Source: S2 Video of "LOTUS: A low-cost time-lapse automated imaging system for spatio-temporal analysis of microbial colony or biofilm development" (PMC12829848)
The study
The authors built a low-cost automated imager that moves up to nine small Petri dishes in turn over a camera, and use it to follow E. coli biofilms and fluorescent reporters over days.

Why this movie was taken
It demonstrates the system on living biofilms. Nine technical replicates (Well 1-9) of E. coli MG1655 carrying two plasmids, GFPmut2 under the rsd promoter and constitutive mCherry (p5mCherry), were spotted on salt-free LB agar in 36.7 mm dishes at 28 °C. Each well has four panels: white light above (labelled Epi-illumination, left; Trans-illumination, right), GFPmut2 (green) lower left and mCherry (red) lower right. Epi-illumination is meant to show surface morphology, transillumination biomass. The two white-light labels may be swapped: the panel labelled Trans-illumination has a dark background and a row of bright spots that look like lamp reflections. Images every 20 min; printed clock runs from 0 to 5 days. No scale bar.

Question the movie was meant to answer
How do biofilm size, appearance and the two fluorescent signals change over time and space, and how do the nine wells compare?

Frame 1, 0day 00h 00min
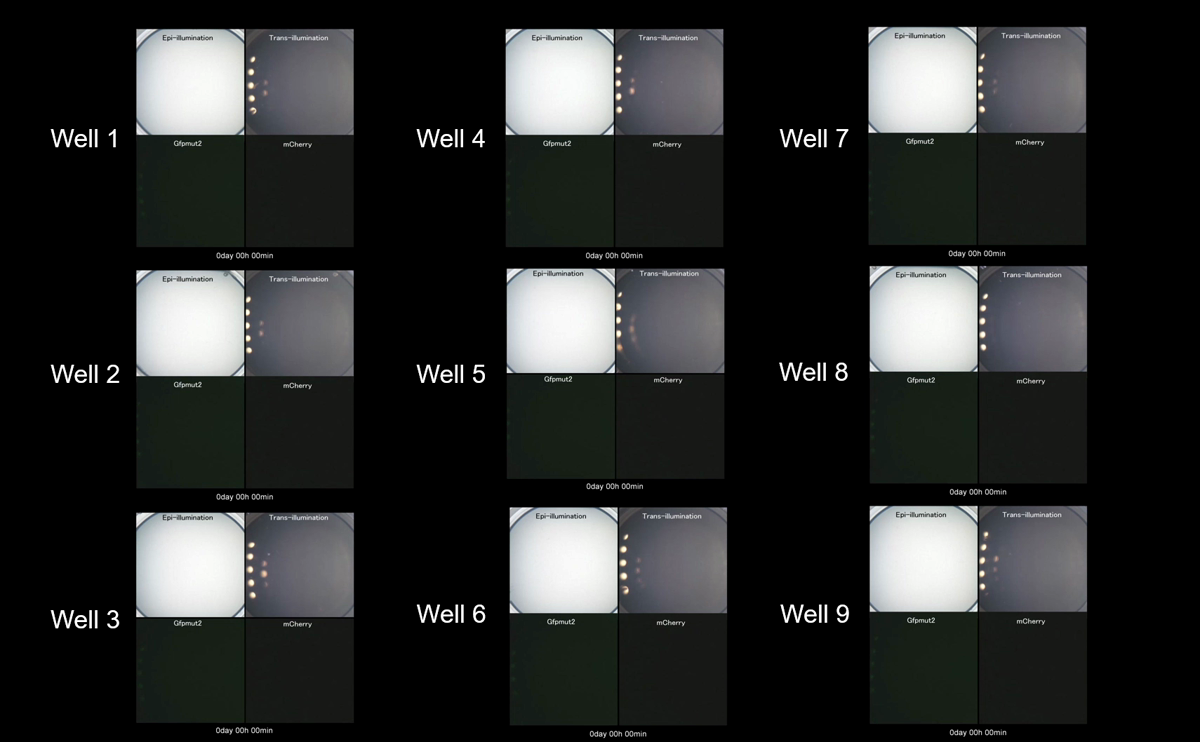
Each dish holds a freshly spotted population of E. coli MG1655 that should grow into a macrocolony biofilm, as dividing cells pile up, spread over the agar and feed by diffusion from below. In other work, low salt and 28 °C favour the RpoS- and CsgD-driven switch to curli amyloid fibres, which bind cells into a matrix; K-12 strains like this one generally make little or no cellulose, so strong wrinkling is not a given. Cells deep in the colony or in its older centre usually run short of nutrients and oxygen first, so physiology comes to vary with position.

The two reporters probe this. Constitutive mCherry should roughly follow the amount of active, protein-making biomass. GFPmut2 reports the promoter of rsd, whose product binds the housekeeping sigma factor σ70 as growth slows and helps RpoS compete for RNA polymerase. Both proteins are stable and need oxygen to mature, so their signals will lag and integrate expression.

At time zero the inoculum is too sparse to detect: all nine wells show clear agar with no colony, and neither reporter rises above a dim, uniform background. The replicates therefore start alike, without visible biomass or detectable reporter; the bright spots near the dish edge are lamp reflections, not cells.

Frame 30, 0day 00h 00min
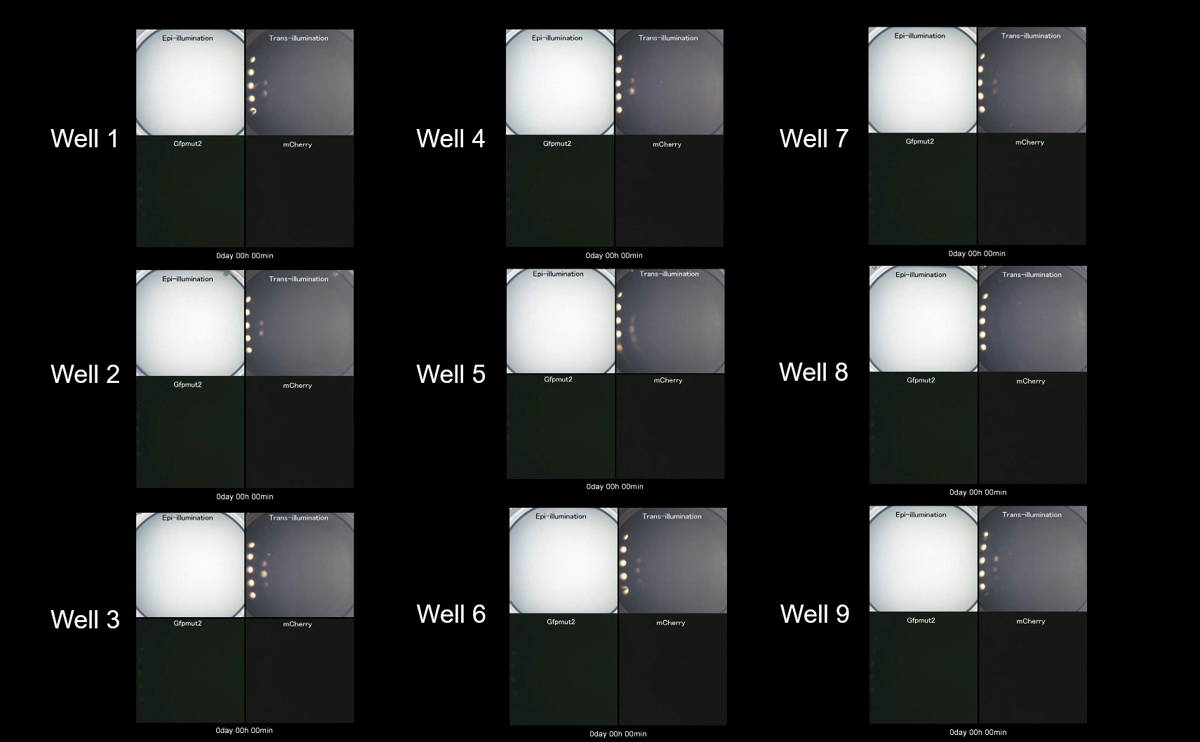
The bacteria have had no time to grow: every well's clock still reads 0 day 00 h 00 min, so this is the same starting point held on screen rather than a later stage. All nine agar surfaces remain clear, and neither the rsd-driven GFPmut2 nor the constitutive mCherry rises above its dim, even background.

This says nothing about lag phase or reporter activity. It does give a steady baseline for each dish, against which the first visible biomass and the first reporter signal can be judged. The missing mCherry need not mean its promoter is silent, because the spotted cells probably already carry some of this stable protein but form too thin a layer for the camera to detect. The same limit applies to any GFPmut2 inherited from the starter culture.

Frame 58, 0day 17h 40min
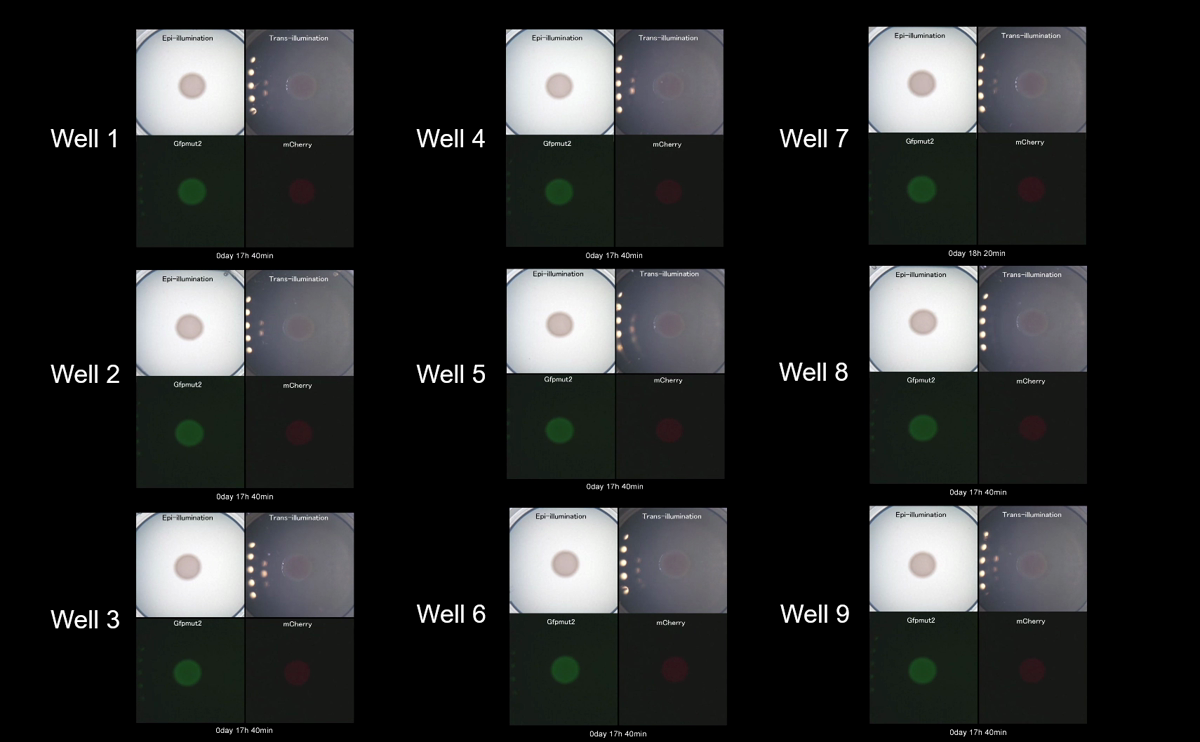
In all nine wells the bacteria have grown from an undetectable film into a macrocolony, first filling the spotted area and then mainly thickening. A faint outline of the spot appears by about 4 h, perhaps where the drying drop left extra cells at its edge, and a full light-blocking disc follows within about 3 h. Between 8 h 40 min and 17 h 40 min the disc widens by about a fifth while the light it blocks nearly triples, so most new biomass goes upward. Its rim is darker than its centre throughout, which fits extra cells at the drop's edge, probably reinforced because edge cells reach fresh nutrients in the surrounding agar. This light-blocking disc, in the panel labelled epi-illumination, supports swapped labels.

GFPmut2 and, more faintly, mCherry become detectable at about 7 h and both brighten across the disc. Accumulating biomass could explain both, so rsd promoter activity per cell has not clearly risen. Basal expression may suffice: growing E. coli already holds about 3,000 Rsd copies per cell, rising only to about 6,000 in stationary phase [PMC3089606]. The replicates match closely, though Well 7's clock runs 40 min ahead.

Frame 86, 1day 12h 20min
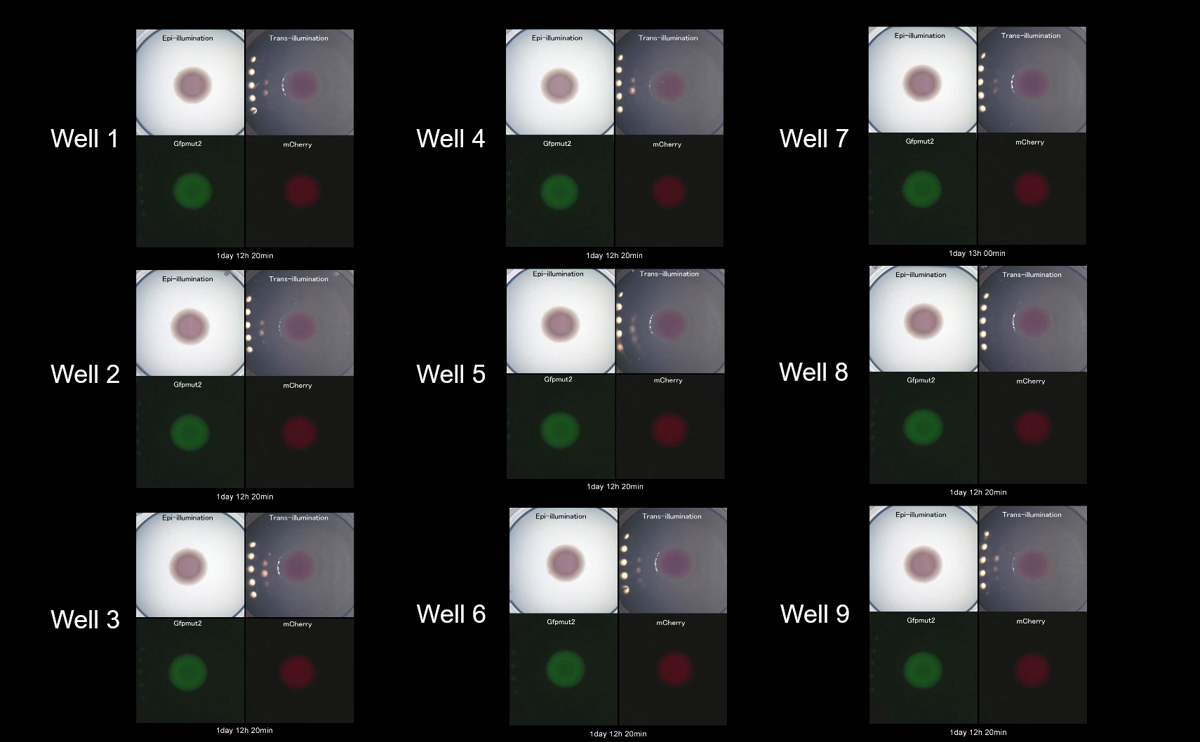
In all nine wells the macrocolonies have shifted from filling the spot to growing outward, steadily widening by about a third. The dark rim of the earlier disc persists as an inner ring that stays near the original spot edge, with a paler collar outside it. The collar is probably a thinner layer of recent descendants dividing where surrounding agar still supplies nutrients, while the centre presumably grows more slowly.

The reporters, which first rose together, now diverge. mCherry in the centre more than doubles, and the older disc turns purplish in white light, as expected if this stable, coloured protein accumulates and matures there. rsd-driven GFPmut2 spreads with the colony, but its central brightness rises by only about a quarter and is levelling off, and a slightly brighter ring now surrounds the centre. So there is no sign of strong rsd induction, although known Rsd levels only about double on entry to stationary phase [PMC3089606], a change this display could miss. Poor blue-light penetration through the thickening colony, or oxygen-limited GFP maturation, could also hide a change in promoter activity. The replicates still agree closely, and none shows obvious wrinkling at this resolution.

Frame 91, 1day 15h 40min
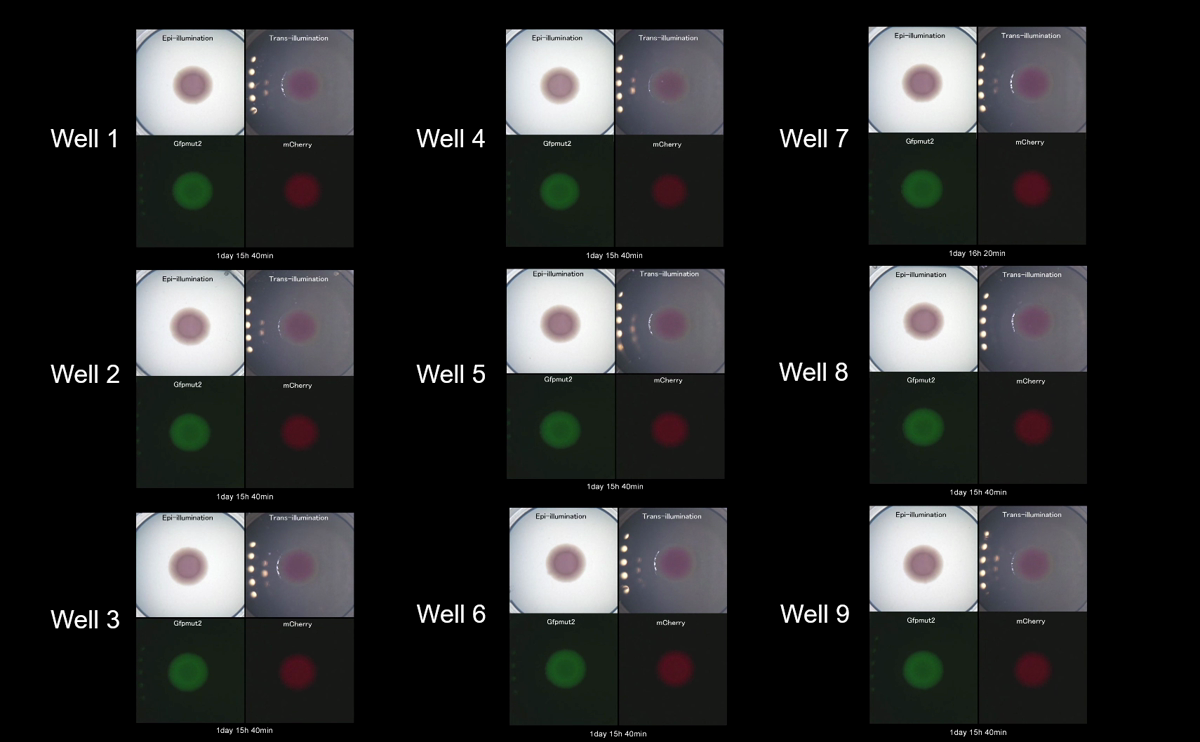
The macrocolonies continue the same slow outward growth, widening by only a few percent over these 3 h 20 min in all nine wells, with no new zone or visible wrinkling. Probably only cells near the margin, next to fresh agar, still divide fast enough to push the edge out, while the inner ring near the original spot stays in place.

mCherry brightens slightly and the older disc stays purplish, consistent with cells still making or maturing this stable protein faster than growth dilutes it. The mCherry disc looks a little narrower than the GFPmut2 disc, so the young collar probably holds too thin or too recent a layer for its weaker red signal to show. rsd-driven GFPmut2 follows the expanding edge without a clear rise in brightness, so strong rsd induction remains unseen, though not excluded. The replicates keep pace in size; Well 4's mCherry looks somewhat dimmer, which could reflect expression or uneven illumination.

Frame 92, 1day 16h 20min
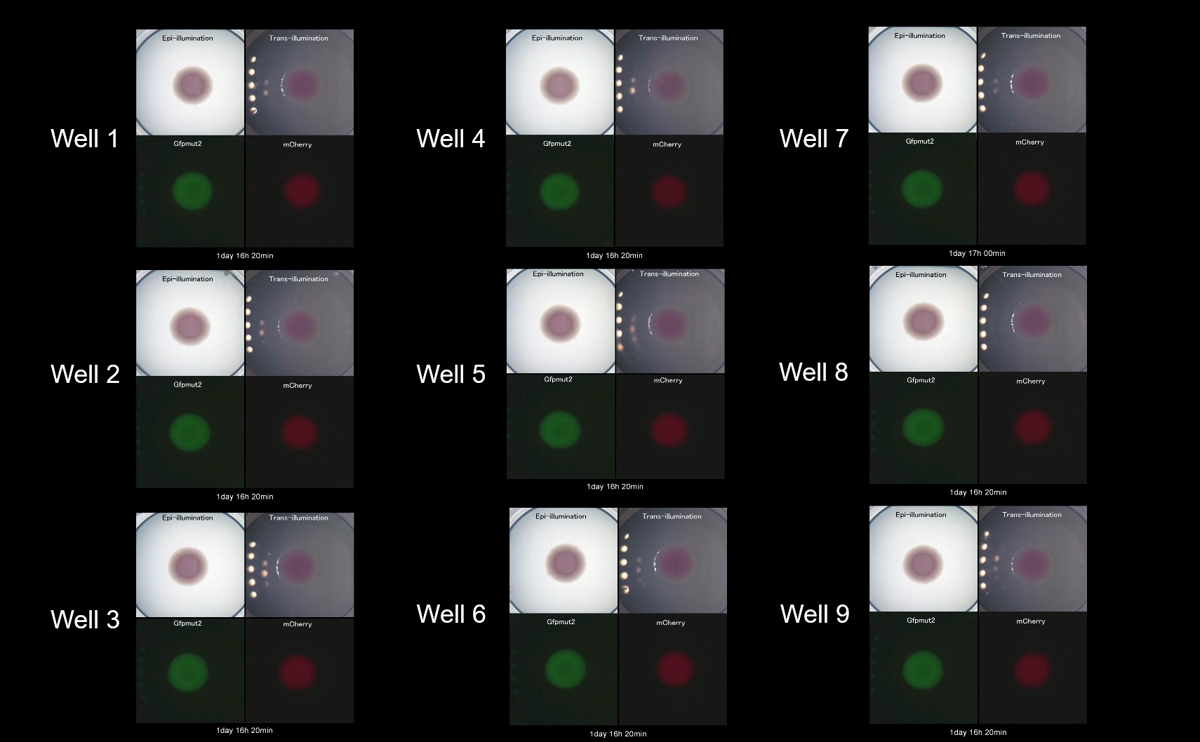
The macrocolonies do not change measurably over these 40 min: in all nine wells the outer edge, the inner ring near the original spot and the paler collar stay where they were, and neither reporter shifts beyond frame-to-frame variation. That fits the slow expansion already seen, because a few percent of widening in more than 3 h predicts less than one percent here, too little to resolve. Growth has therefore not necessarily stopped; cells at the margin are probably still dividing.

The steady signals also argue against any sudden, colony-wide switch in rsd promoter activity, though stable GFPmut2 would report a gradual rise late and a fall hardly at all. Well 6's margin carries a slight bulge in both frames, perhaps a local unevenness in the spreading edge, but it is not growing visibly, so it is no evidence yet of a faster-growing variant.

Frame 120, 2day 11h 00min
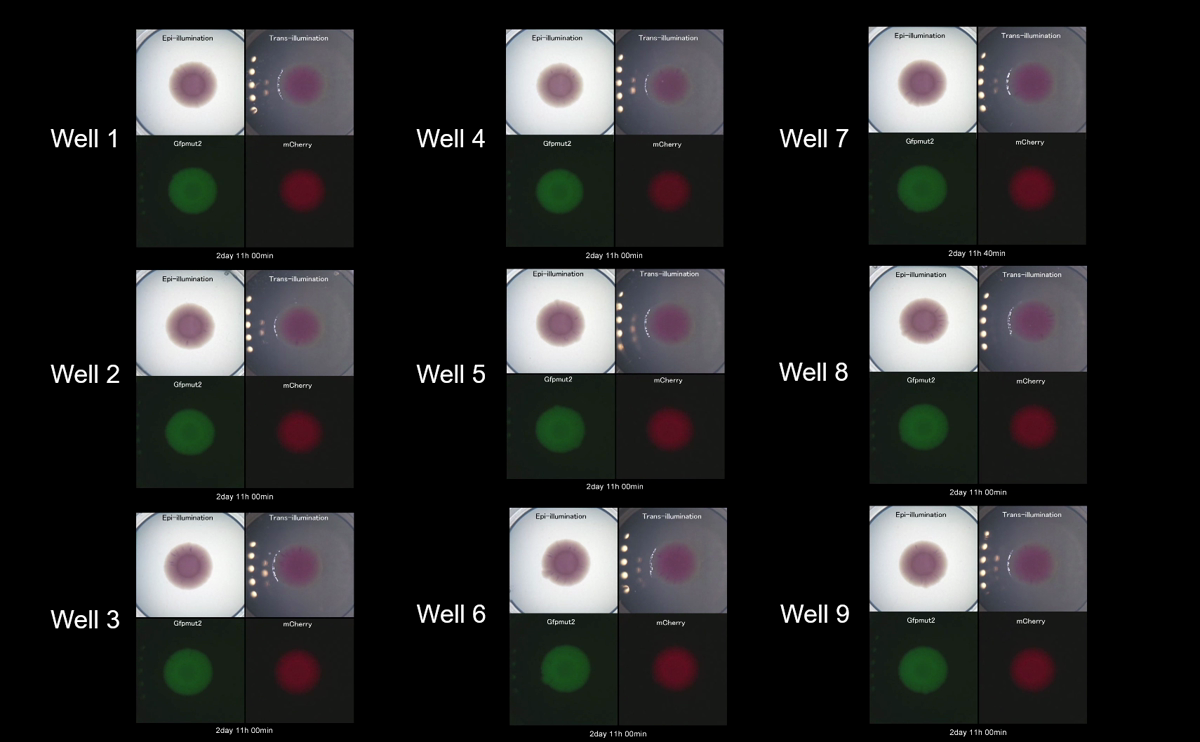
The macrocolonies keep expanding over these 18 h 40 min, but more slowly: they widen by about 20%, against about a third in a similar period before. Nutrient depletion in the surrounding agar probably slows the marginal cells. Behind them the young collar darkens and turns purplish, and the mCherry disc widens nearly to the GFPmut2 edge. This supports the earlier idea that the collar was too thin or too recent for mCherry to show. mCherry in the old centre gains about another fifth, whereas rsd-driven GFPmut2 stays level there and only spreads with the biomass.

The colonies also lose their even texture. From about day 2, short dark purple radial streaks appear in the collar outside the inner ring, first in Wells 3, 6 and 8 and by now in most wells. They could be shallow folds, or narrow lineages founded at the advancing front whose cells hold more mCherry.

The margin loses its smooth outline too. Well 6's bulge has grown into a distinct lobe, which strengthens the case for locally faster expansion, and smaller bumps appear in Wells 5, 8 and 9. Faster-spreading mutants are one possibility; local differences in agar wetness or matrix are another. GFPmut2 in Well 6's lobe argues against wholesale loss of its reporter plasmid. The wells still match in overall size, but now differ in edge shape.

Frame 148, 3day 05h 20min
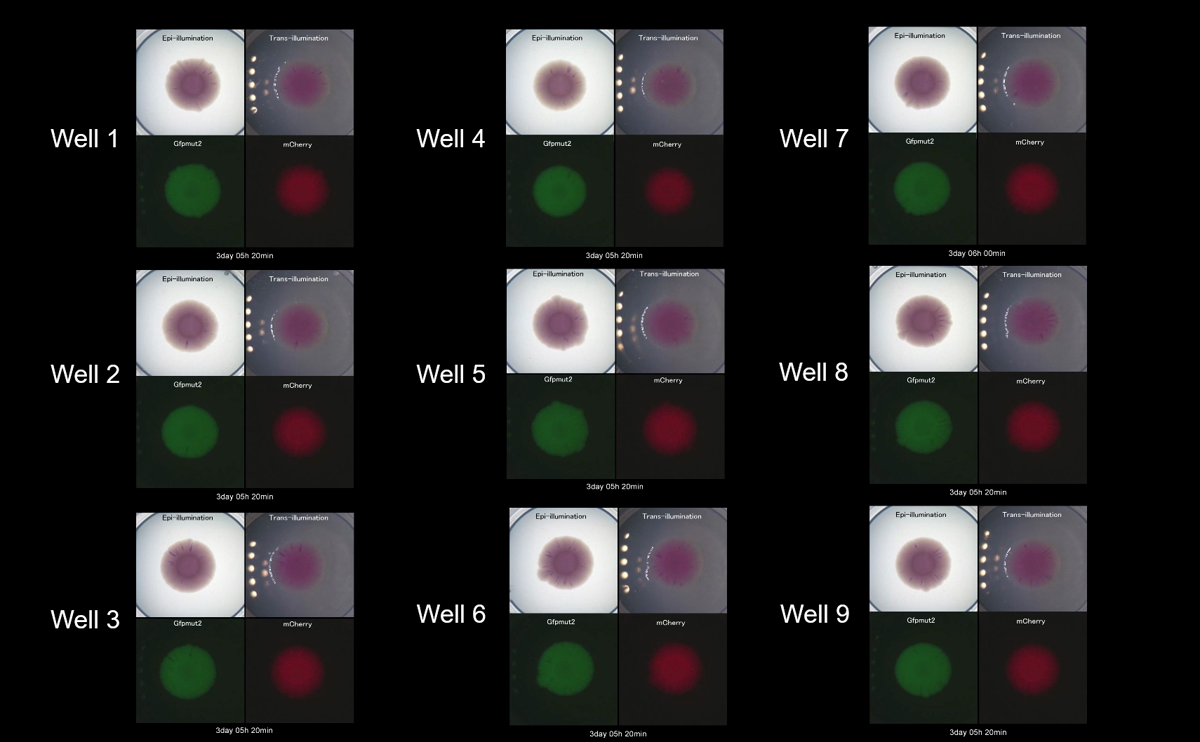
The macrocolonies are still spreading, widening by roughly another 14% over 18 h 20 min, while the radial streaks behind the margin become a general feature. All nine wells now carry them, most heavily Wells 3, 6 and 8 and least Wells 2, 1 and 7. Individual streaks keep their inner ends in place and lengthen outward as the colony advances, trailing the margin by a narrow gap. That is how a lineage founded at the front would be laid down, becoming visible as its mCherry builds up. Folds that lengthen as the sheet spreads remain possible.

mCherry is somewhat brighter in the strongest streaks than beside them, and GFPmut2 now dips slightly below its surroundings there. At first, the same places were about as bright in GFPmut2 as their neighbours, so these cells did not obviously start without GFP. Either extra mCherry now masks the GFP signal, or cells in the streaks are gradually losing it.

Lobes now break the margin of Wells 1, 5, 6, 7 and 8, while Wells 2 and 4 stay rounder. GFPmut2 fills these lobes, but mCherry stays rounder and narrower, again lagging in recent growth. In the old centre mCherry gains about 15% while rsd-driven GFPmut2 is level or slightly lower, so strong rsd induction remains unseen.

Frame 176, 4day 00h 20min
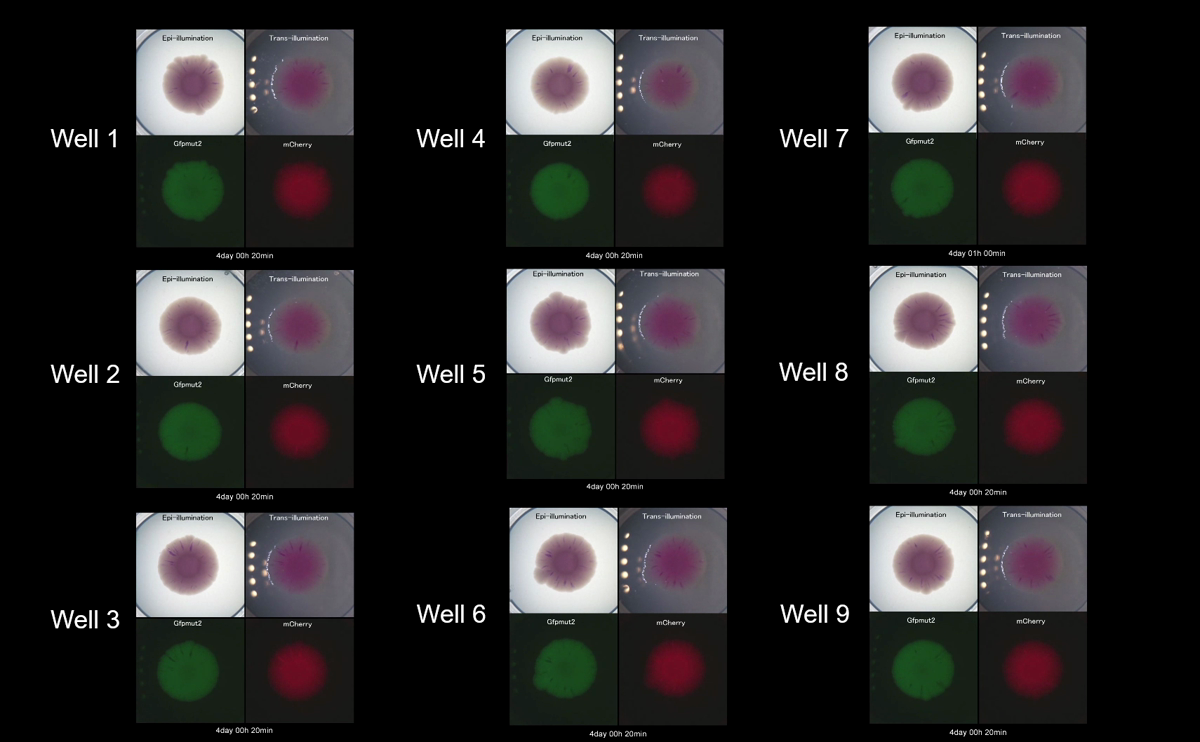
The macrocolonies are still spreading, but more slowly: they widen by about 10% in 19 h, against roughly 14% in the previous interval, as expected if the marginal cells are gradually exhausting nearby nutrients. Lobes persist and are most prominent in Wells 1, 5 and 6, while Wells 2 and 4 stay rounder, so local differences in spreading continue.

The two reporters now move in opposite directions. mCherry in the old centre gains about another tenth and extends into the lobes of Wells 5 and 6, supporting the idea that its signal lags behind recent growth. rsd-driven GFPmut2 begins to fade there, by about 6%, though Well 4, whose mCherry is dimmest, keeps its GFP level. Absorption by mCherry-rich biomass or falling GFP content could both cause this; it need not mean that the rsd promoter shut off.

The radial streaks darken and multiply in every well. In the strongest ones mCherry stays above its surroundings while the GFPmut2 deficit deepens. This is the same opposition as in the centre, as expected for lineages that make more mCherry or have lost GFP expression. Thick ridges rich in mCherry could look similar.

